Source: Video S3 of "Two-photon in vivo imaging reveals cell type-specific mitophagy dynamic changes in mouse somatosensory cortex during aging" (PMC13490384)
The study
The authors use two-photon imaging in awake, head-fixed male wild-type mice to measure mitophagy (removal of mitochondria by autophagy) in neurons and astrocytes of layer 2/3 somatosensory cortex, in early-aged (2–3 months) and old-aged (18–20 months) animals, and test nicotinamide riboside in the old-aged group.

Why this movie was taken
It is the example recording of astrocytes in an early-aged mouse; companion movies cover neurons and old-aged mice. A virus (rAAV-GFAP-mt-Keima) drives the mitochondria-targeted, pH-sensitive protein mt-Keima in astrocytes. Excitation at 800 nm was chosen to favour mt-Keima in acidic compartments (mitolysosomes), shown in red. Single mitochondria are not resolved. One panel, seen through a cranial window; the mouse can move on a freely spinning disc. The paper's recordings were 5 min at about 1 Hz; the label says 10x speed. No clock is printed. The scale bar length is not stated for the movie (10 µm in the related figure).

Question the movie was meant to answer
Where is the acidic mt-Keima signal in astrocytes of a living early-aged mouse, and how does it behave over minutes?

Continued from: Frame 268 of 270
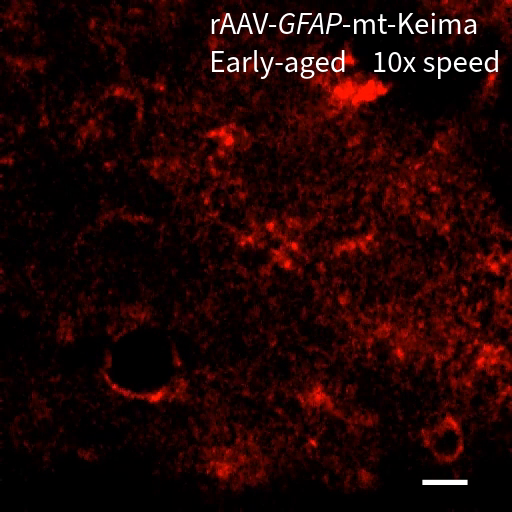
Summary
Astrocytes remove damaged or surplus mitochondria by enclosing them in autophagosomes that fuse with lysosomes. Because mt-Keima resists lysosomal proteases and changes its excitation at low pH (PMC6008047), its acidic signal mainly reports an accumulated mitolysosome store. At the start, this store filled probable somata and branches, a dim mesh of fine processes, and endfeet around a large vessel. It kept this layout to frame 268. Each scan is held for three frames, so the 270 frames hold 90 scans, about 1.5 minutes at roughly 1 Hz.

Three kinds of change lie on this stable layout. Most scan-to-scan flicker of the mesh, arbor and curved process is no larger than photon noise. The large vessel's endfoot rim varies beyond noise within a second: its compact patch lost over 40% at frame 55 and was back at 58. Near the field's edge, one territory and the smaller ring's wall dimmed by about a sixth, and a compact patch between them by half, mostly between frames 85 and 150. At frame 253, as the tissue swung sideways, the territory and ring regained their starting brightness for one scan. That makes a drift in sampled depth likelier than clearance. I saw no travelling pools, and the large vessel's diameter stayed within about 3%.

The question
The movie answers this partly. Acidic signal lies in soma-like clusters, branches, mesh and perivascular endfeet, as frame 1 shows. Frames 64, 178, 241 and 268 show the same main pools, including the compact endfoot patch and central arbor, so location is stable over 90 seconds. The recoveries at 55–58 and 253 show that the real fluctuations are mostly reversible and tied to movement; depth shifts of several microns are known in awake mice (PMC7318612).

It does not show individual mitochondria being delivered or degraded, and balanced turnover would be invisible. The compact edge patch did not recover at 253, so a real local loss there cannot be excluded. Without a neutral-pH channel, patchiness could reflect expression. One young animal says nothing about ageing or nicotinamide riboside.

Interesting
Acidic signal is uneven around the large vessel: a compact patch and neighbouring crescent outlast the sparser wall (frames 1–268). Endfeet may differ in local mitophagy, but autofluorescent lysosomes could mimic the patch; in 3-month mouse cortex they occur in microglia, endothelium and over half of astrocytes (PMC10067636). I am confident of the asymmetry, not its cause. The two walls flicker independently, so pulsation of the vessel may move them through the plane. Dual-excitation ratios, faster volumetric stacks, and endfoot and macrophage markers would test this.

One compact cluster far from the large vessel stays much brighter than the others throughout. That cell may hold more mitolysosomes, although high expression or autofluorescence is equally plausible. About half of its core sits at the display ceiling, so its steadiness cannot be judged. An expression reference, pH-insensitive control and uninfected tissue would separate these.

The smaller ring keeps its outer outline while its wall dims. It could be endfeet around a capillary or perinuclear mitolysosomes in a soma. I cannot decide between them, and the choice affects how signal is assigned to compartments. Intravascular dye, a nuclear label and a z-stack would settle it.

